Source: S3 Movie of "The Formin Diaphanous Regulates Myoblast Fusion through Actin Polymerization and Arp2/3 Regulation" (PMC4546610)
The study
Embryonic body wall muscles of Drosophila form when fusion competent myoblasts recognise, adhere to and fuse with a founder cell or growing myotube. Actin filaments gather at the contact, called the fusion site. Diaphanous (Dia) nucleates and elongates linear actin filaments. The authors lower or raise Dia activity in myoblasts and examine fusion and actin in fixed and living embryos.

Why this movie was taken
It belongs to the tests of excess Dia activity. A living stage 14 embryo expresses DiaΔDAD::GFP in mesoderm and muscle cells (DMef2-Gal4>UAS-diaΔDAD::GFP). This Dia lacks its autoinhibitory DAD domain, so it is constitutively active. Green shows where this protein is; it is not a direct actin marker. Single panel, confocal; the methods describe maximum projections of z-stacks taken every 30 or 60 s, but the interval for this movie is not stated and no clock is printed. The authors' white arrow marks a fusion site. Scale bar 5 µm.

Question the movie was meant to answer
Where is constitutively active Dia in myoblasts, and how do its signal and the cell contacts behave over time?

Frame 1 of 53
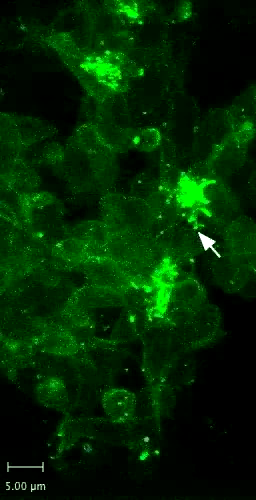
In the body wall of a stage 14 Drosophila embryo, fusion competent myoblasts build muscle by adhering to founder cells or growing myotubes and merging with them. Other work shows that adhesion receptors of the Duf and Sns families bring the membranes together. Branched Arp2/3-dependent actin then builds an invasive focus, usually 1–2 µm wide, in the fusion competent cell; it pushes against the partner and disappears just before the cells merge (PMC4256407). Dia adds linear filaments and is normally held shut by its DAD tail until Rho-GTP opens it. Here that brake is missing, so the experiment asks where permanently open Dia goes, and whether contacts carrying it resolve.

Already, DiaΔDAD::GFP is strongly concentrated at a few places rather than spread evenly. A faint pool fills the cytoplasm and traces the cortex of several rounded myoblasts, while the accumulation at the arrowed fusion site spans about 5 µm and sends out short, finger-like projections. A second, elongated one, about 8 µm long, lies among neighbouring cells, probably along a contact, and a third, about 6 µm across, sits in a more distant cluster. The protein therefore still localises without autoinhibition. The spikes may reflect formin-built actin bundles or membrane protrusions, but actin is unlabelled, and one frame cannot show whether any contact is progressing or stalled.

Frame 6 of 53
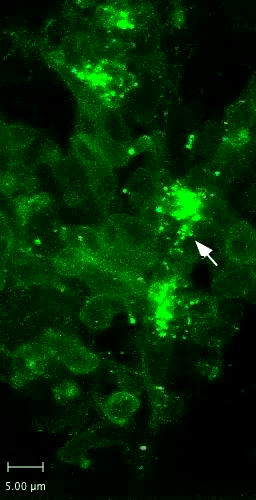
The DiaΔDAD accumulations hold together while their edges remodel, as if a stable core were exchanging material with a restless periphery. At the arrowed site the core stays about 5 µm across, but its long fingers on the far side shorten and are largely gone by frame 6. Separate puncta multiply around it, and from frame 4 some appear in the gap toward the elongated accumulation, which also persists and changes outline. The spikes are therefore probably labile protrusions rather than fixed bundles. The puncta could be Dia clusters at protrusion tips, vesicles or fragments leaving the core; these frames cannot separate them.

Neighbouring myoblasts shift and change outline, so they are still motile, but none visibly merges at the arrowed site. If frames are 30–60 s apart, only 2.5–5 minutes have passed. Normal actin foci can last longer than that, so this persistence does not yet show a block. The core is saturated, so turnover inside it would be hidden.

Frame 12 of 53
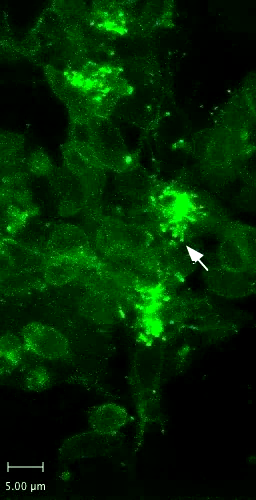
DiaΔDAD keeps remodelling at the edges of its large accumulations, and one protrusion now goes through much of a cycle. From the end of the elongated accumulation nearest the arrowed site, an arm grows to about 3–4 µm by frames 9–10, thins, curls into a hook at frame 11, and is only a detached spot by frame 12. This is plausibly a Dia-rich finger whose connection was lost as it collapsed, so at least some of the puncta noted earlier may be remnants or tips of protrusions. Short rods beside the arrowed core at frame 7, gone within a frame or two, fit that view, though thin processes leaving the imaged depth could look similar.

Around the arrowed core the peripheral signal changes form more than amount: few outliers at frame 8, a short arc beside the core at frame 10, and a fringe of short spikes by frame 12. The brightest part of the core shrinks by about a fifth from frame 8 to frame 12 while its overall size holds, so some Dia may be shifting from centre to spikes. Neither large accumulation dissolves, and no cells visibly merge. With 5.5–11 minutes elapsed if frames are 30–60 s apart, that remains compatible with either slow progress or a stall.

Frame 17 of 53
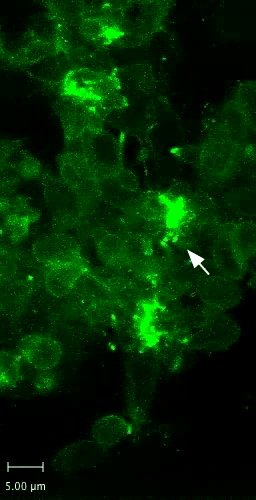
DiaΔDAD keeps being redeployed around persistent cores. The arm from the elongated accumulation returns at its earlier site: about 3 µm long in frame 13, a fainter curve of about 5 µm by frame 15, broken up by frames 16–17, when puncta lie in the gap instead. The detached spot at frame 12 was therefore probably not a final collapse. The arm may be regrowing, or Dia may be repeatedly loading along an existing cell edge, which its curve now suggests.

The arrowed core loses most of its side spikes and becomes a narrower body, still about 5 µm long, with a few puncta beside it. The loss is steady: signal in the few micrometres around the core falls in every frame, by about two fifths between frames 12 and 17. A single focal jump would not look like that, so I would read it as progressive retraction of the periphery, not dissolution, although slow drift in depth could add to it.

The rounded myoblast touching a tapered neighbour, with a small Dia spot that comes and goes at their contact, stays separate. At 8–16 minutes if frames are 30–60 s apart, no merger is visible, but a stall remains unproven.

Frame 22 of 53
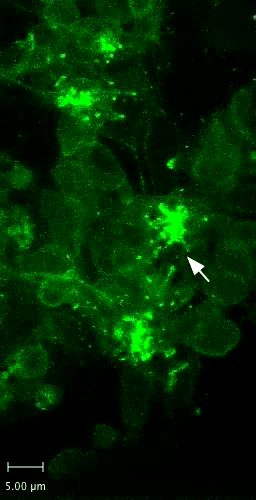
Permanently open Dia still cycles through the cell periphery, and the elongated accumulation itself now loosens. It forks into short arms at frames 19–20, and by frame 22 it is a cluster of lobes about 6 µm long with dark gaps and satellite clumps. This could be the start of dispersal, but earlier rearrangements reversed and total signal is not clearly lost.

The arrowed core stays compact through frame 20, then bristles radially by frame 22, so its earlier narrowing was temporary. A separate rod about 2–3 µm long appears in the gap at frame 21, and another group lies beside the elongated cluster, suggesting Dia also loads onto cell edges or thin protrusions away from the cores.

The small rounded myoblast loses its contact spot, then dims and shrinks. It probably leaves the imaged depth; a smaller dim outline remains, so this is not evidence of fusion. At 10.5–21 minutes if frames are 30–60 s apart, no merger is visible.

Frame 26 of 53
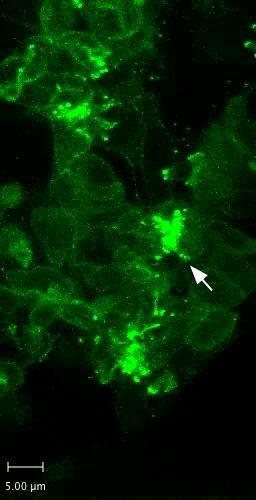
Open Dia reassembles where it had loosened, so the earlier hint of dispersal weakens. By frame 23 the elongated accumulation is again a bar about 7 µm long, and its arm regrows from the same end, reaching 4–5 µm by frame 25 with a brighter tip. At frame 26 the arm is thinner and the bar has pinched into a small knot and a broader mass. This recurrence suggests a lasting local cue, probably a contact or cell edge that repeatedly recruits Dia.

The arrowed core broadens, then narrows, while short prongs and puncta border a dark rounded area beside it, consistent with Dia following a cell's edge. Elsewhere, a neighbouring myoblast gains a curved Dia-rich cortical patch in frames 25–26, facing a persistent punctum across a gap. This could be a new protrusive front, although cells are also drifting through the imaged depth.

Both main cores persist without visible merger, at 12.5–25 minutes if frames are 30–60 s apart.

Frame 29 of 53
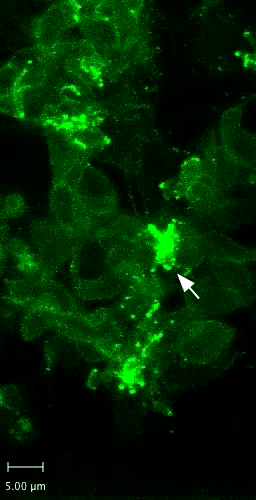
Open Dia now fills more of the route between the two main cores. By frame 27 the elongated accumulation's arm and the separate rod line up as a nearly continuous beaded chain about 7 µm long. The chain breaks into puncta at frame 28, then partly reforms at frame 29. This favours repeated Dia loading along an existing cell edge or thin process over regrowth of one free finger. The elongated core meanwhile compacts to about 4–5 µm and loses about a fifth of its signal as its small knot detaches and disappears, whereas the arrowed core keeps its size, with two blunt prongs.

In the more distant myoblast cluster, Dia lines a whole cell border about 8 µm long, brightest at frame 28, so it can load along an extended edge as well as gather in clumps. A third accumulation there loosens from a dense clump with radiating fingers into a beaded row about 8 µm long, flanked by curved rods; remodelling is not peculiar to the arrowed site. The myoblast with the cortical patch bulges slightly toward its neighbouring punctum, weakly supporting a protrusive front.

No merger is visible after 14–28 minutes if frames are 30–60 s apart.

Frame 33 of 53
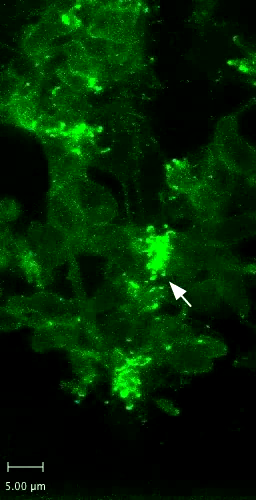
Open Dia now leaves the route between the two main cores and gathers at its ends. The chain breaks into puncta at frame 30, while the arm stays attached and reaches about 4 µm; the arm then thins and is gone by frame 32, and a broader loop of about 3 µm extends from the same end at frame 33. The elongated core lengthens again to about 6 µm and loosens into a looped mesh. Arm material may have been drawn back into it, but local unloading would look similar. Beside the arrowed core, a faint streak at frame 30 gathers into a clump about 2 µm across by frame 32. At frame 33 the clump is drawn out but still bright, with finer short rods beside it: Dia can assemble a new side cluster within about three frames and keep it.

The arrowed core bristles and smooths without shrinking, and the third accumulation's beads condense toward one end. At the tissue margin, a small body flattens into a process and rounds up again, so cell edges remain motile.

No merger is visible at 16–32 minutes if frames are 30–60 s apart. In normal embryos actin foci last about 12 minutes on average but some exceed 30 (PMC4256407), so such persistence suggests stalled contacts without proving it.

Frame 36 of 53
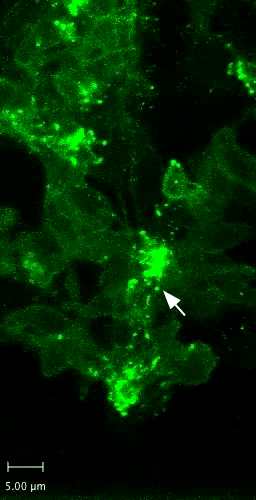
Open Dia repeats its load-and-release cycle along the route between the two main cores. The elongated accumulation sharpens an arm of about 4 µm at frame 34, whose outer end separates as a clump at frame 35 and lies farther out as a short rod by frame 36. Meanwhile the side cluster beside the arrowed core persists through all three frames, diffuse at frames 34–35 and a compact knot by frame 36, and beads again line the gap. The beads' return supports a lasting cell edge or thin process that recruits Dia, although out-of-plane links could be missed; the knot's persistence shows that not every outlying patch is transient. The elongated core itself rearranges into a partial ring about 4 µm wide around a dimmer centre, perhaps Dia on the rim of a contact or small protrusion.

The arrowed core stays bright, about 5 µm long, and frays into puncta at its far end. Nearby, a myoblast's Dia becomes a clearer cortical outline with a bright tip, while a marginal cell rounds into a lobe, so cell shape remains dynamic.

No merger is visible after 17.5–35 minutes if frames are 30–60 s apart; a stall remains likely but unproven.

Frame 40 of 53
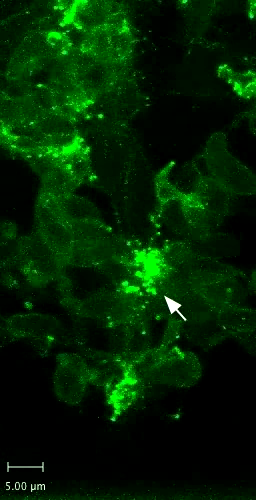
Open Dia now diverges at the two main cores: the elongated accumulation loses about a third of its signal between frames 37 and 40, while the arrowed core holds its own. The elongated accumulation keeps its ring with a dim centre through frame 39; at frame 40 the bright side stretches into a ragged bar about 6–7 µm long while the rest of the rim fades. A ring lasting about four frames is more than a flicker, so Dia may have been lining a contact or small protrusion. Nearby cytoplasm dims too over these frames, so drift in depth may explain part of the loss. Its arm disappears and beads along the gap thin out, while the side cluster beside the arrowed core thickens to about 3 µm long. That core bristles radially, then becomes a granular, rounder mass without shrinking.

At the third accumulation, a satellite punctum shows a thin link to the core at frame 38, draws closer and is no longer separate by frame 40. This supports some puncta being tips of retracting protrusions.

The myoblast with the cortical outline changes from rounded to a narrow, bent process with a pointed tip, and a marginal cell becomes a distinct rounded body. Both may partly reflect changing depth, but cell shape remains dynamic. No merger is visible after 19.5–39 minutes if frames are 30–60 s apart, so the arrowed contact remains consistent with a stall.

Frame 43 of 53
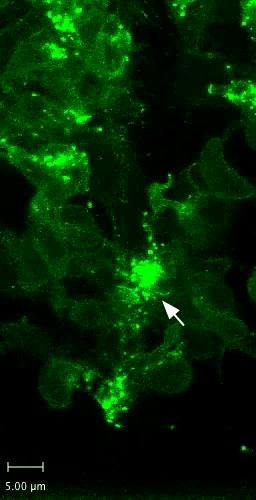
Open Dia at the arrowed site converts a side cluster into fine protrusions without consuming the core. The clump beside it bends into an arc at frame 41, curls into a ring about 2 µm across at frame 42, then gives way to hair-like spikes about 2 µm long by frame 43, while the core rounds up to roughly 4 µm. The ring may outline a ruffle or small protrusion whose Dia reloads onto finer projections. Constitutively active Dia doubles the number of filopodia on fusion competent cells of pharyngeal muscle (PMC4256407), so formin-built spikes are plausible, although only actin labelling could show it here.

On the core's other side, beads line up over about 6 µm toward the bent myoblast, suggesting a second thin process or cell edge that recruits Dia.

The rounded myoblast beside the elongated accumulation gains a Dia-bearing neck toward it at frames 41–42, which breaks into puncta by frame 43, so this cell still probes or adheres. The elongated accumulation becomes more granular and does not regain its lost signal, staying near 60% of its frame-37 level.

No merger is visible after 21–42 minutes if frames are 30–60 s apart: protrusive activity continues at the arrowed site without visible resolution, while the neighbouring accumulation stays depleted.

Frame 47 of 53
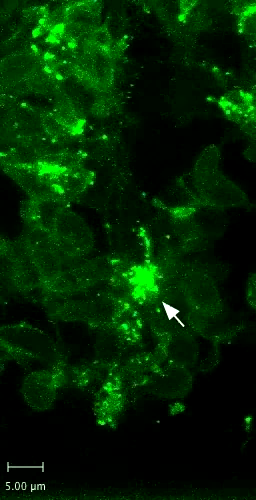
Open Dia at the arrowed site gathers from scattered beads into a sustained projection, while the elongated accumulation disperses. On the side of the arrowed core facing the bent myoblast, the beads thicken from frame 45 into a nearly continuous rod 4–5 µm long, still tied to the core at frame 47. The bent process thins and is essentially gone by then, through retraction or loss from the imaged depth. The rod outlasts it, so my earlier idea of a process linking the two cells weakens; a core-borne protrusion is now as plausible as Dia loading along another cell's edge.

On the opposite side, the hair-like spikes give way to puncta, again labile, while the core stays about 4 µm across. The elongated accumulation halves its signal from frame 43 to frame 47 and loses its brightest spots, leaving a granular patch. The surrounding tissue does not dim as a whole, so real unloading is likely, although one rounded neighbour also fades and depth drift may contribute. Normal actin foci vanish just before fusion (PMC4256407), but no cell here opens into another, so disassembly without fusion is equally possible. Another rounded neighbour shifts away but keeps a small Dia patch at the contact. In the distant cluster, one streak condenses into a compact wedge while another clump breaks apart.

No merger is visible after 23–46 minutes if frames are 30–60 s apart.

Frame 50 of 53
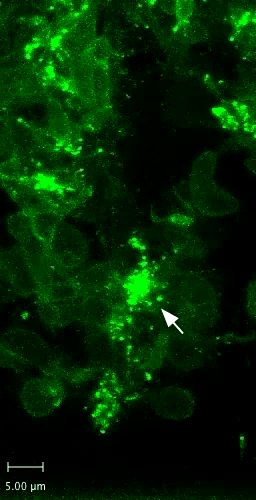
Open Dia behaves differently at neighbouring sites, concentrating at one while dispersing at another, which favours local control over tissue-wide assembly or loss. In the distant cluster, the wedge opens into an L-shape at frame 48 and breaks into short pieces along a rounded edge by frame 50. The bar beside it stays bright and compacts. The wedge was therefore probably a transient load on one cell's cortex, although drift in depth could contribute.

At the arrowed site, the rod bends at its tip and breaks into beads below a separate clump, so what looked sustained is labile too. A narrow Dia-bearing cell still lies beyond it, leaving a link to that neighbour possible. Beads also extend from the core's opposite side toward the elongated accumulation. That accumulation shows no real recovery: it stays a granular patch with about a quarter of the signal it began with, unlike its earlier reversals. A nearby marginal myoblast rounds up and remains separate.

The arrowed core stays about 4 µm across, and no merger is visible after 24.5–49 minutes if frames are 30–60 s apart, still consistent with a stall at that contact.

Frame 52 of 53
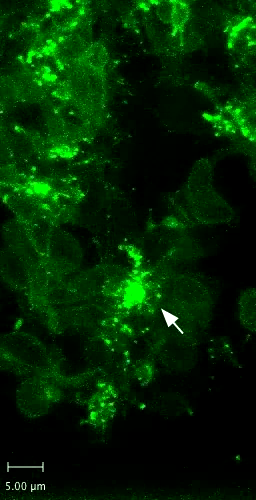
Open Dia reconnects the broken projection at the arrowed site: the beads between core and clump fill in by frame 51, and by frame 52 they form a thick, hooked rod about 5 µm long that is continuous with the core. The last break was therefore a gap in Dia loading rather than loss of the projection. The core stays near 4 µm and bristles again, while beads on its opposite side scatter, so its periphery is remodelled unevenly.

The elongated accumulation remains a dim mesh and ends with only about a fifth of its starting signal. Next to it, a punctum gives way to a small, rounded Dia-lined outline, perhaps a protrusion or a cell edge entering the imaged depth. The marginal myoblast fades almost completely in one frame; without a visible opening into a partner, loss from the imaged depth is likelier than fusion. A thin marginal process also breaks into puncta.

After 25.5–51 minutes if frames are 30–60 s apart, no merger is visible. A stall remains the favoured reading for the arrowed contact, whereas the elongated site has lost most of its Dia without a visible outcome.

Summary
Drosophila myoblasts fuse where a fusion competent cell adheres to a founder cell or myotube. In other work, branched actin builds an invasive focus there that vanishes just before fusion (PMC4256407), while Dia supplies linear filaments once Rho-GTP opens it. DiaΔDAD lacks that brake and stayed localised throughout: a faint pool marked cytoplasm and cortex, and the strongest signal sat in a few accumulations.

The arrowed one persisted from frame 1 to frame 52 (about 25.5–51 minutes if frames are 30–60 s apart), going from a spiky 5 µm body to a rounder core near 4 µm. Its periphery kept remodelling: fingers were lost by frame 6, spikes retracted steadily over frames 13–17 and returned by frame 22, a side cluster lasted from frame 31 to frame 42 before giving way to fine protrusions, and a rod formed, broke and refilled over frames 45–52. The elongated accumulation first loosened and recovered, then lost signal, mostly over frames 37–47, ending as a dim mesh with about a fifth of its starting signal. Between them, arms and beads came and went. Neighbouring myoblasts changed shape and drifted, but none visibly merged.

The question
The movie answers the question partly. Localisation is clear: constitutively active Dia concentrates in large accumulations, including the marked fusion site, with weaker cytoplasmic and cortical signal and changing puncta and protrusions (frames 1, 17, 33, 43 and 52). The arrowed core persists while its edges remodel within a few frames; the elongated one disperses late. In the companion fixed embryo with the same protein, Sns accumulates beside and partly over the Dia signal where rounded myoblasts meet, supporting a contact site.

Contact behaviour is less clear. No merger was visible, which fits stalled fusion, and DiaΔDAD impairs fusion in pharyngeal muscle (PMC4256407). But normal foci average about 12 minutes and some exceed 30 (PMC4256407), membranes are unlabelled, cells move through the imaged depth, and the interval is unknown. Without a control movie of normal Dia, neither a block nor its cause is shown. The signal also cannot reveal whether actin accumulates there or is linear or branched.

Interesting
1. Open Dia repeatedly returned to the same route between the two main cores (frames 9–40), as an arm, chain or beads, and lined a whole 8 µm cell border elsewhere (peak at frame 28). A lasting cell edge or thin process may recruit it. In tubular epithelia, Rho1 and PI(4,5)P2 localise Dia, and removing DAD tightens that localisation (PMC3707080). I am fairly sure of the recurrence, unsure of the structure. Test with a membrane marker, Rho-GTP and PIP2 sensors, and a DiaΔDAD lacking its Rho-binding domain.

2. The arrowed core outlasted its changing spikes and beads. It may be a stable scaffold or a rapidly exchanging pool; saturation hides which. I am confident of the contrast, not of its cause. Test with FRAP at unsaturated exposure and an actin reporter, and by comparing full-length Dia.

3. The two main sites diverged: the elongated accumulation lost about four fifths of its signal while the arrowed core lost little measurable signal. At frames 48–50 a distant wedge likewise broke up while a nearby bar compacted. This suggests local control; the dispersal could be a contact resolving or one failing. Confidence is moderate, because some cells near the elongated site also dim with depth and the arrowed core is saturated. Test with faster, deeper volumes, a membrane marker and local optogenetic Rho activation.

